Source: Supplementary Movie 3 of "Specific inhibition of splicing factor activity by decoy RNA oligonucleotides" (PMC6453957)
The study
The authors design short, single-stranded 2'-O-methyl RNA oligonucleotides made of repeated binding motifs for a splicing factor (RBFOX1/2, PTBP1 or SRSF1), introduce them into cells, and test what they bind and what they do to splicing and cell behaviour.

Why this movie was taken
It is one of three live recordings following the RBFOX1/2 decoy (RBFOXi), labelled with Cy5, after lipofectamine transfection, together with dextran, used here in relation to endosomes. The cells are, from the text, U87MG human glioblastoma cells. Single panel, three colours. The colour key is not given: red is probably Cy5-RBFOXi, green probably dextran, and blue probably a DNA stain; treat these as unsure. The legend says only "18 hours post transfection", probably the length or end of the recording; 24 frames, with no printed clock. Frame interval and scale are not stated.

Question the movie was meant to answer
Where in the cell is the labelled oligonucleotide found over the hours after transfection, and how does its position relate to that of the dextran-labelled compartments?

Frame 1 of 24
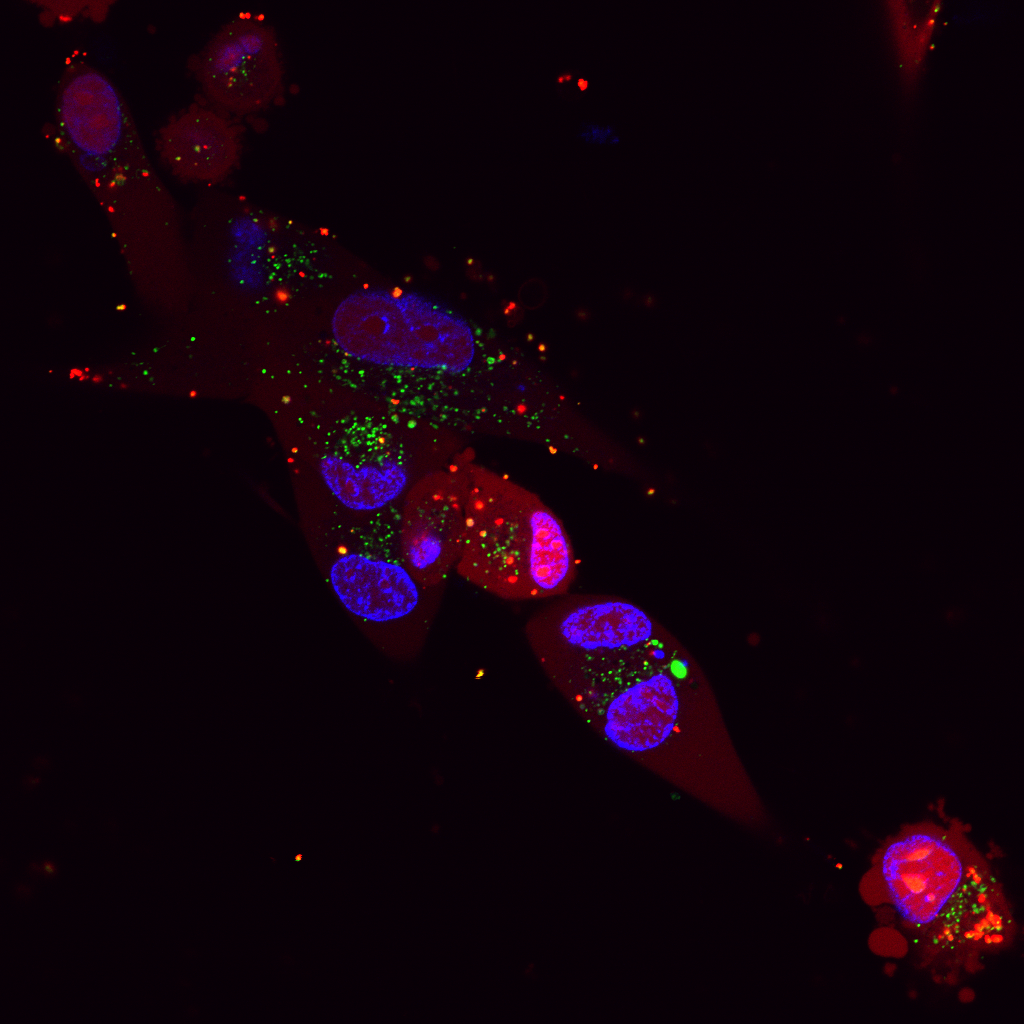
These are probably U87MG glioblastoma cells, which take up lipofectamine-oligonucleotide complexes largely by endocytosis. Dextran cannot cross membranes and is endocytosed too, so it marks endosomes and lysosomes. To act as a decoy, the Cy5-RBFOXi must escape these compartments, reach the cytosol and pass through nuclear pores to the nucleus, where RBFOX proteins regulate splicing. The movie asks how much stays trapped and how much gets through. I assign the signals by their patterns, since no key is given.

Escape has already happened in many cells: a diffuse Cy5 haze fills the cytoplasm, which sealed vesicles would not give. Dextran stays in fine puncta clustered beside the nuclei, so its endosomes are not broadly leaking. Most dextran puncta carry no Cy5 (only about one in six does), so most endosomes hold no visible complex. The reverse differs: well over half of the bright Cy5 spots also carry some dextran, far above chance. This fits shared endosomes inside cells, but spots at cell edges and outside cells overlap nearly as often, so dextran probably also sticks to undelivered complexes and overlap alone proves little.

Delivery is uneven. In the elongated binucleate cell, both nuclei hold only modest Cy5, between patches of dense chromatin, whereas its rounded neighbour has the most strongly loaded nucleus in view. Another heavily loaded cell is blebbing, with bright DNA-poor patches inside its nucleus, possibly nucleoli. It looks stressed or dying, so its membranes may be leaky, and one frame cannot separate cause from consequence.

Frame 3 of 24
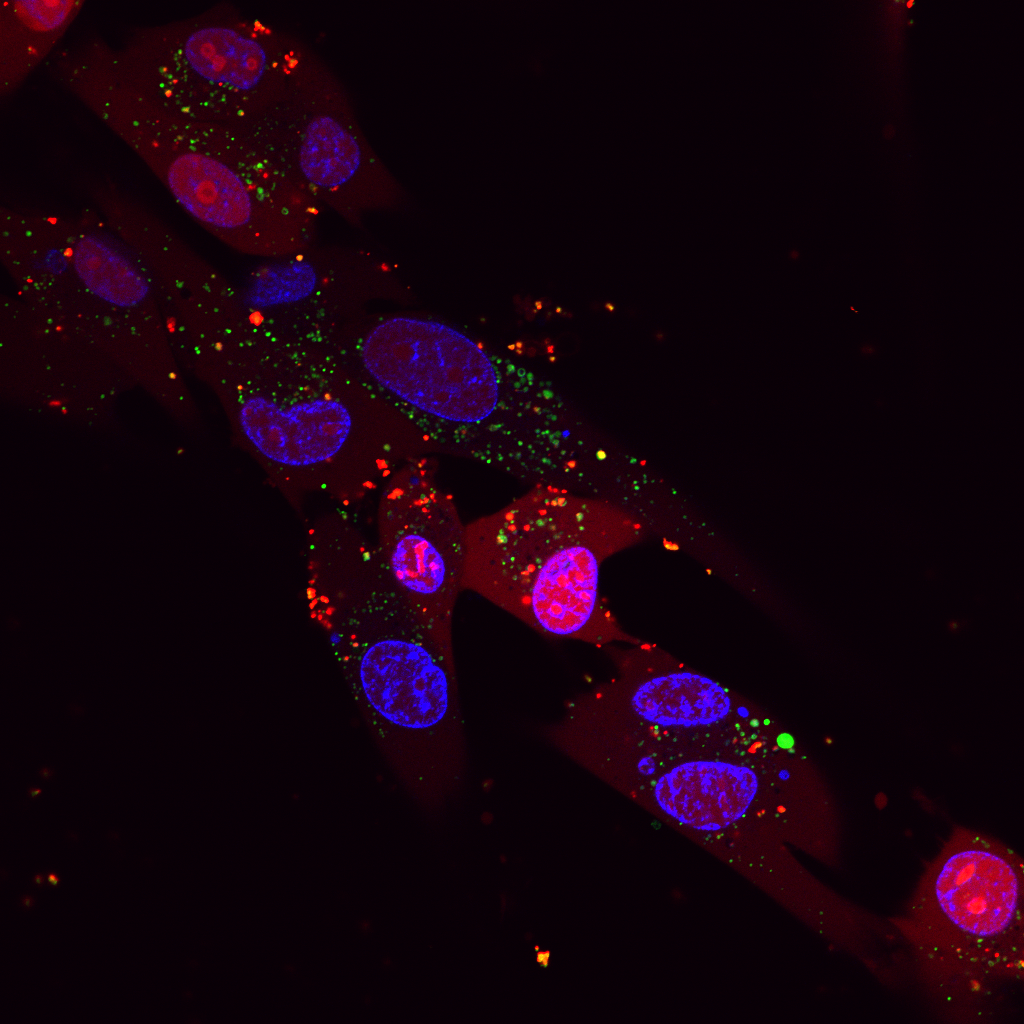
The transfected cells are spreading and recovering, and the Cy5-RBFOXi that has reached their nuclei stays there. The blebbing cell has pulled in its blebs and flattened by the next frame, yet its nucleus remains strongly loaded. This corrects my suspicion that it was dying: high nuclear decoy does not require a lasting membrane breach, and the blebbing was probably temporary, as in cells reattaching or leaving mitosis.

The rounded, loaded cell on the other side of the binucleate cell has also spread, and the small cell beside it shows bright Cy5 patches in its nucleus. That nucleus more than doubles in outline over these frames as its Cy5 rises, so part of the gain may be the nucleus coming into focus or expanding. In several nuclei near the top, Cy5 gathers in compact, DNA-poor bodies, some ring-like, strengthening the nucleolus idea without proving it.

The binucleate cell remains modestly loaded, so delivery still differs between cells. Dextran stays in vesicles, some ring-like and larger beside the biggest nucleus, possibly swollen endosomes. More Cy5 clumps line some cell margins, probably complexes awaiting uptake.

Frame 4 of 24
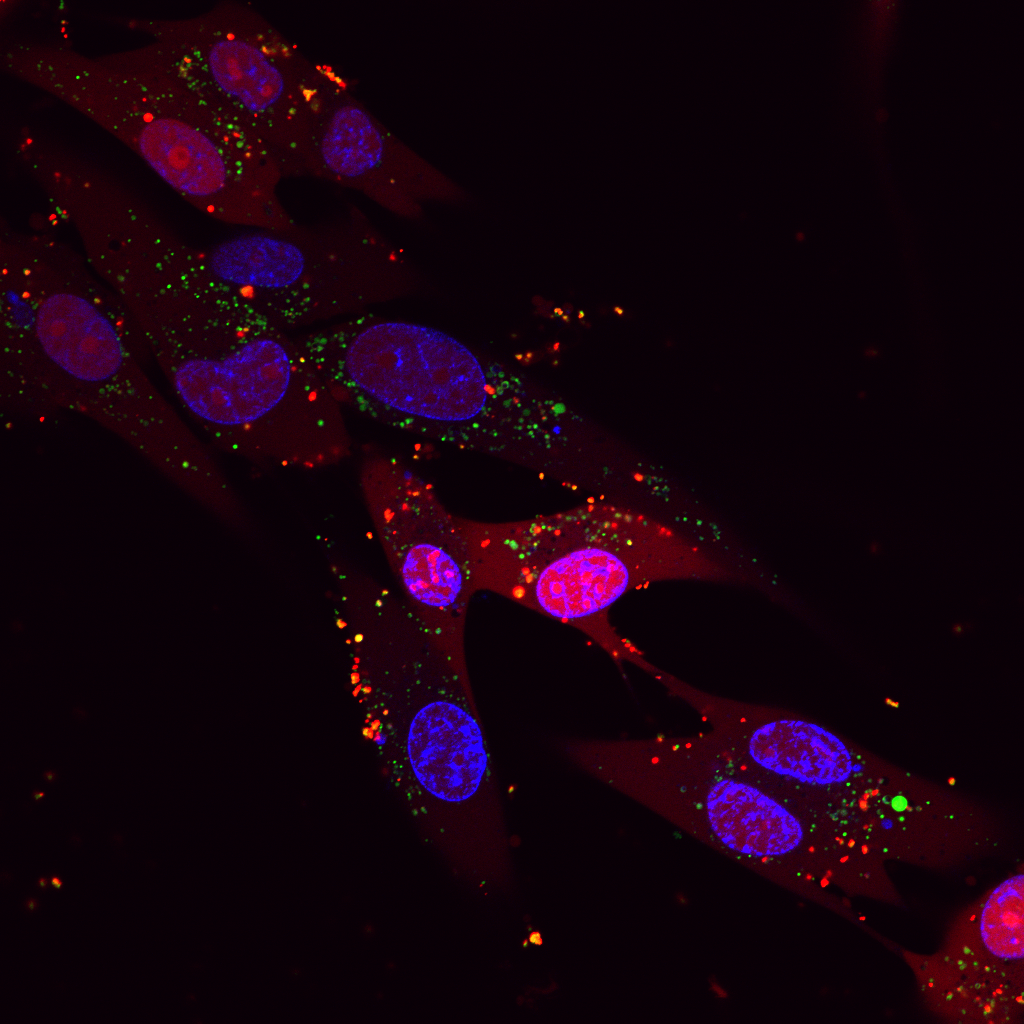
The nuclei keep the decoy they have already received while the cells crawl. The heavily loaded nucleus turns as its cell stretches out, yet its Cy5 stays far above the cytoplasmic haze and in the same bodies between chromatin. The small neighbour likewise keeps its bar-shaped patch, while its nucleus enlarges and brightens a little more. This suggests retention at nuclear binding sites, though the individual molecules could still be exchanging.

Complexes at the surface are not enough. The cell below carries a row of Cy5 clumps along its margin as it moves, yet its nucleus stays poorly loaded. Release into the cytosol is probably the limiting step.

Dextran remains punctate, and the large dextran-filled body beside the binucleate cell's nuclei travels with that cell. It could be a swollen compartment inside, but also dextran-soaked debris stuck to the surface, since similar bright bodies lie free between cells in a companion recording. Clumps on bare substrate still carry both signals, which again limits what overlap can say about shared endosomes.

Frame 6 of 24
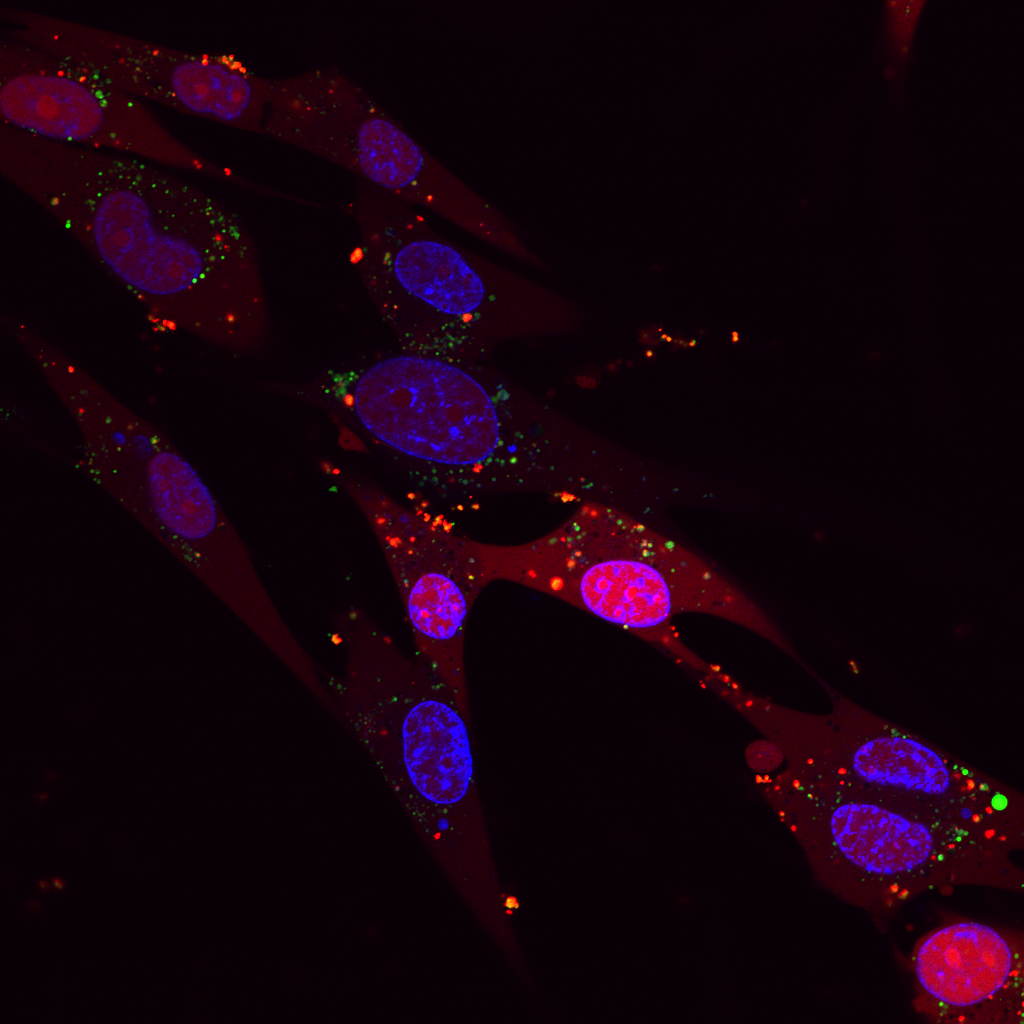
The glioblastoma cells keep migrating, and a cell's decoy load stays its own even when it touches a neighbour. The heavily loaded cell loses its thin link to the binucleate cell, then re-extends a process studded with Cy5 clumps and meets it again, yet the binucleate cell's nuclei stay modestly loaded. The loaded cell and its small neighbour appear joined by a bright bridge, but their nuclei still differ: the small one holds about two-thirds as much Cy5 signal, and its cytoplasm is dimmer too. They may be daughters with an inherited dose, or separate cells in contact; no division was seen. The small nucleus's bar-shaped patch has given way to several smaller patches between chromatin while its overall Cy5 level holds, so retention does not mean a fixed arrangement.

Most clumps have left the margin of the poorly loaded cell below without its nucleus gaining Cy5; I cannot tell whether they detached or entered.

Dextran stays in puncta that travel with their cells. In the migrating cell with the indented nucleus, they gather mainly on its concave side, probably around the centrosome, where late endosomes and lysosomes commonly collect.

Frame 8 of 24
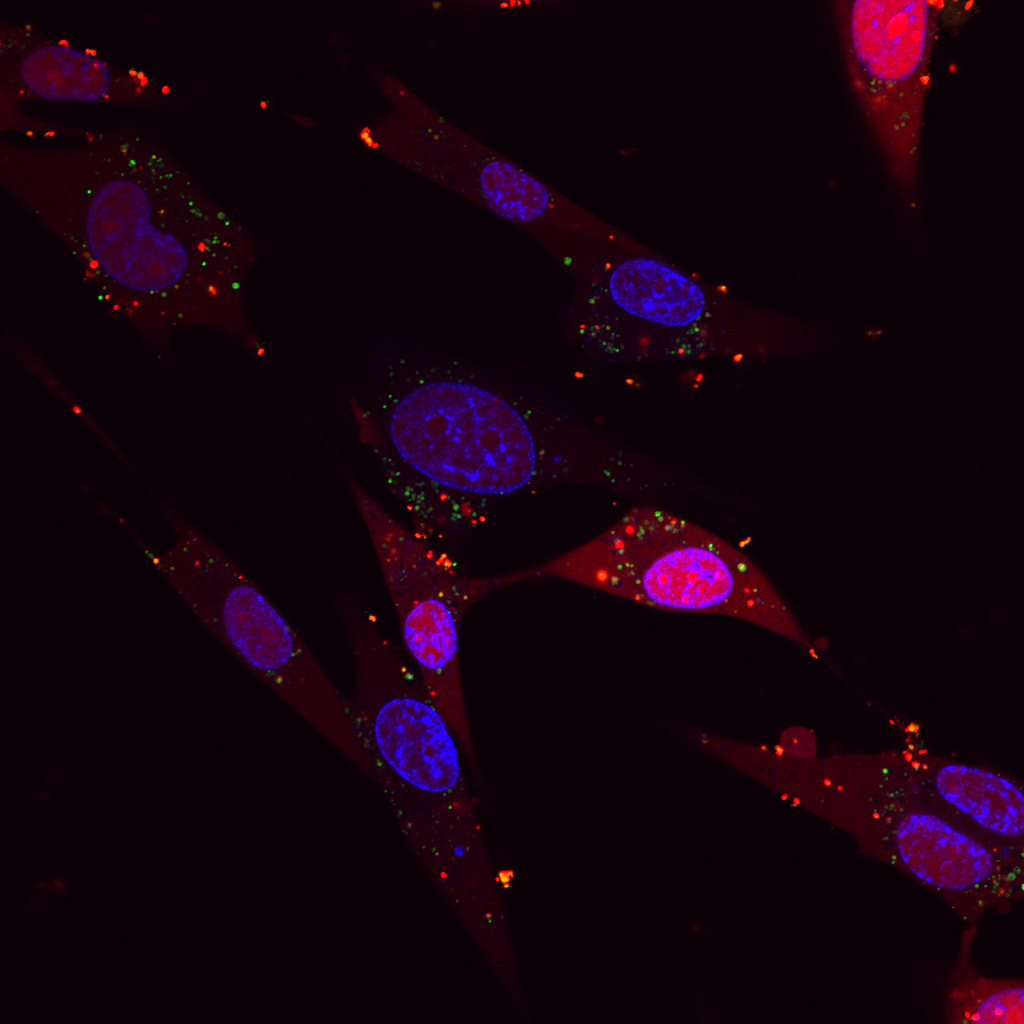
The Cy5-RBFOXi that has reached a nucleus stays concentrated there over the cytosol without visibly building up further, while dextran stays confined to vesicles. The first loaded nucleus is level or slightly dimmer over these frames. A second heavily loaded cell crawls in from the top with the same arrangement: a bright nucleus holding brighter DNA-poor bodies, a dimmer cytoplasm, and discrete dextran puncta. Strong delivery therefore does not require wholesale endosome rupture, although small or brief leaks would be missed.

The loaded cell moves away from its small neighbour and their bridge thins to a thread, while both nuclei remain loaded. The small cell's cytoplasm is still clearly dimmer, and a freely diffusing oligonucleotide should even out across an open channel, so shared cytoplasm is unlikely; inherited dose or separate uptake remain possible.

The poorly loaded cell near the top has crawled into the area where clumps lay on the substrate. Clumps now border it, but its nuclear Cy5 rises only slightly, as the nucleus also comes into sharper focus. Again, contact alone seems insufficient.

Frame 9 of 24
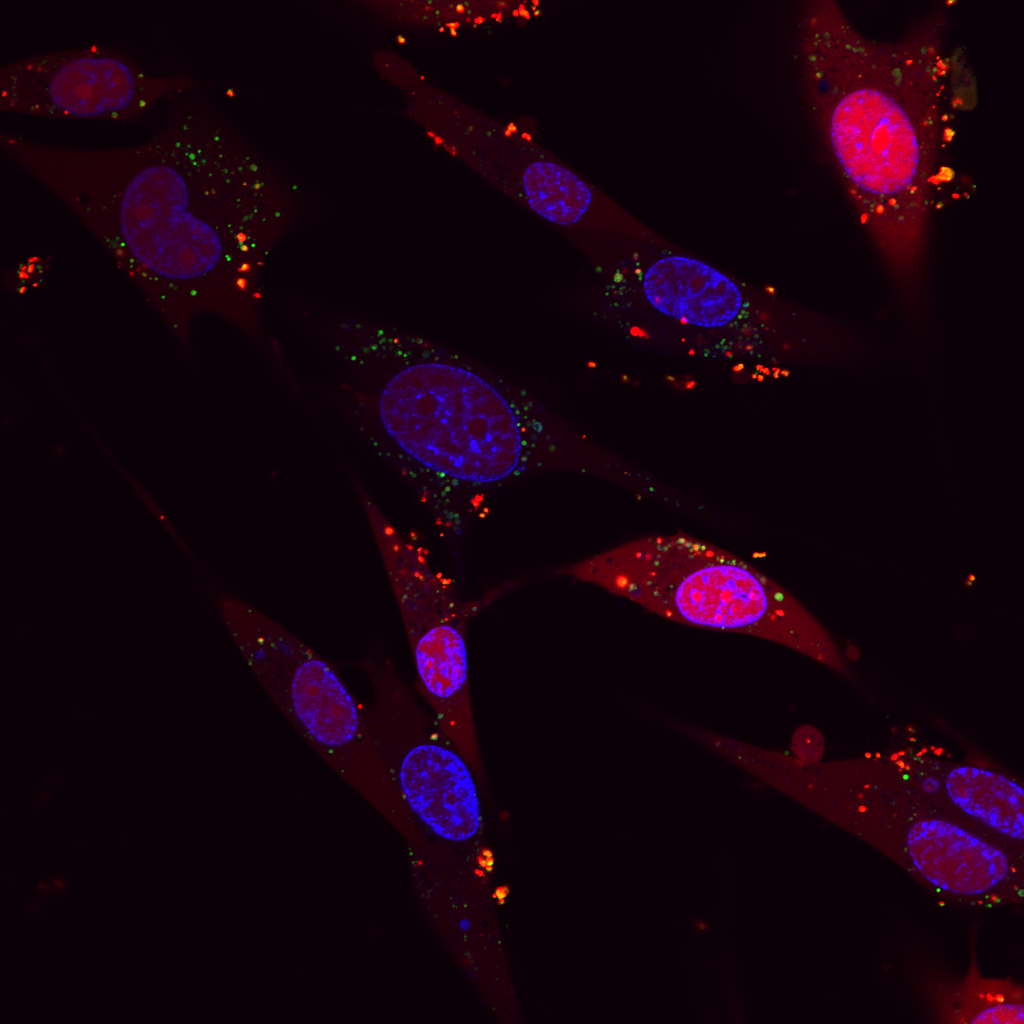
The poorly loaded cell near the top probably now holds trapped Cy5-RBFOXi rather than merely touching it. A compact Cy5 body lies in its cytoplasm beside the nucleus, where a dimmer, probably out-of-focus spot sat before, and more clumps line its nearby margin, yet its nucleus gains no more Cy5. If that body is inside and not lying over the cell, uptake has occurred without productive release, which supports escape as the limiting step.

The second heavily loaded cell has now crawled almost fully into view. Its nucleus stays brightest, with brighter DNA-poor bodies, while dextran remains in discrete puncta around it. Clumps crowd one side of this cell too, so their presence does not predict nuclear dose.

In the first loaded cell, about two-fifths of the dextran vesicles also carry Cy5, close to the share in the preceding frames. Complex and dextran probably meet in some endosomes there, although vesicles stacked in depth would look similar and no steady merging is evident. Its bridge to the small neighbour persists only as a faint thread.

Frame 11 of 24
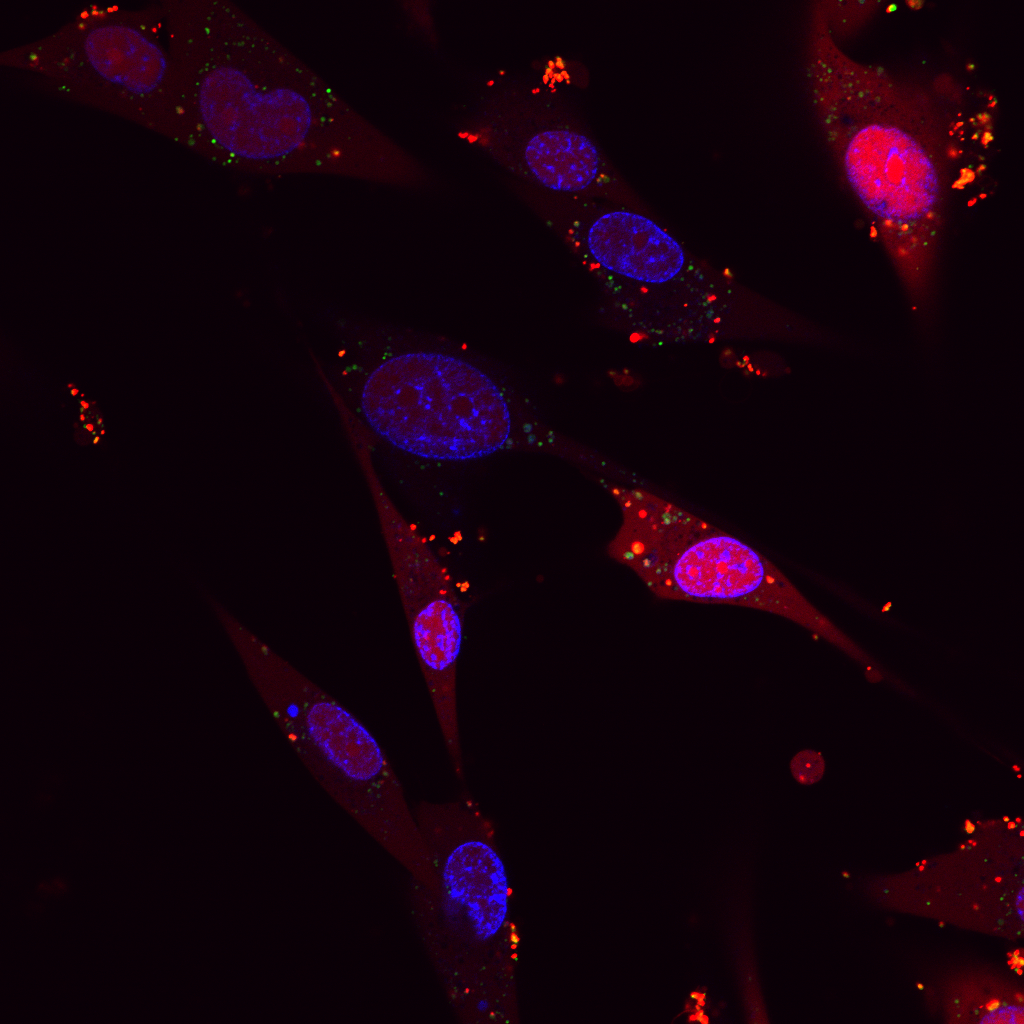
The loaded cell and its small neighbour have separated: their thread fades, then is gone except for a short stub, and the loaded cell's end retracts into a blunt, concave edge. Both nuclei remain strongly loaded after the link is lost, so neither needs continuing supply from the other. Exchange through it earlier cannot be excluded.

Inside the loaded cell, a large Cy5 body travels with the retracting end, next to several ring-like dextran vesicles. Decoy therefore probably persists in compartments even where plenty has reached the nucleus, and dextran still shows no broad release. The lower poorly loaded cell's nucleus becomes indented as the cell crawls, without gaining Cy5, so bending alone does not let decoy in.

Correction: some clumps I placed on bare substrate travel far and now lie in a faint Cy5 haze, so they may be loose or attached to cell fragments. In the migrating cell with the indented nucleus, dextran is now dispersed, so the earlier clustering was not fixed.

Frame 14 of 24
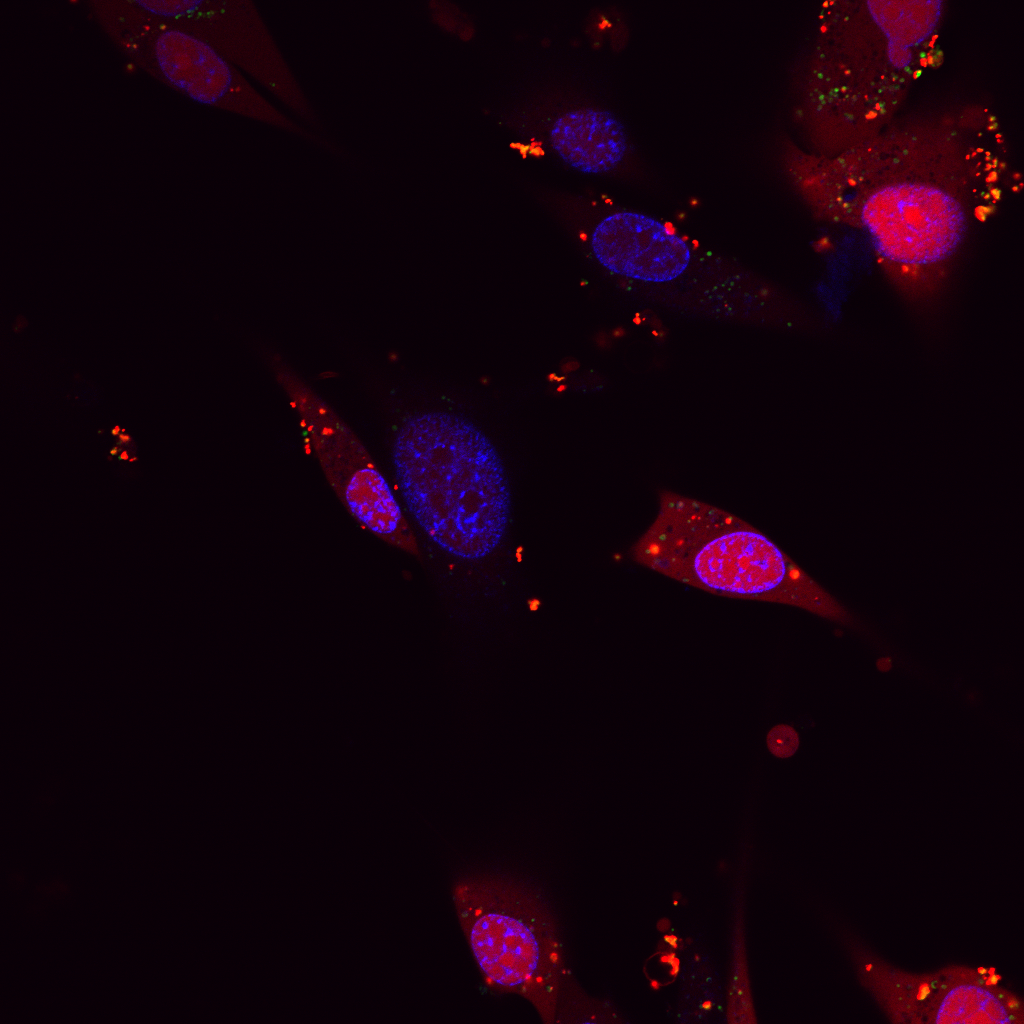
The cells keep their own decoy doses while contacts form and break. The loaded cell loses its thin contact with the cell with the biggest nucleus and shortens, still holding a large Cy5 body and dextran vesicles. The small loaded cell withdraws its tail and slides along that same poorly loaded cell; two nuclei now lie almost side by side yet differ sharply in Cy5, so neighbours are not visibly sharing decoy. It leaves clumps behind, so those were probably never internalised by it.

In the poorly loaded cell near the top, a Cy5 body now abuts the nucleus without loading it; closeness does not substitute for release.

Both lower poorly loaded cells crawl out of view. The bright nucleus appearing there is probably a new arrival, not sudden loading, since its shape and chromatin differ.

Another loaded cell enters at the top with a budded nucleus, possibly a weakened or constricted envelope. Cy5 still exceeds its cytoplasmic level, and dextran remains punctate, so the bud shows no obvious leak.

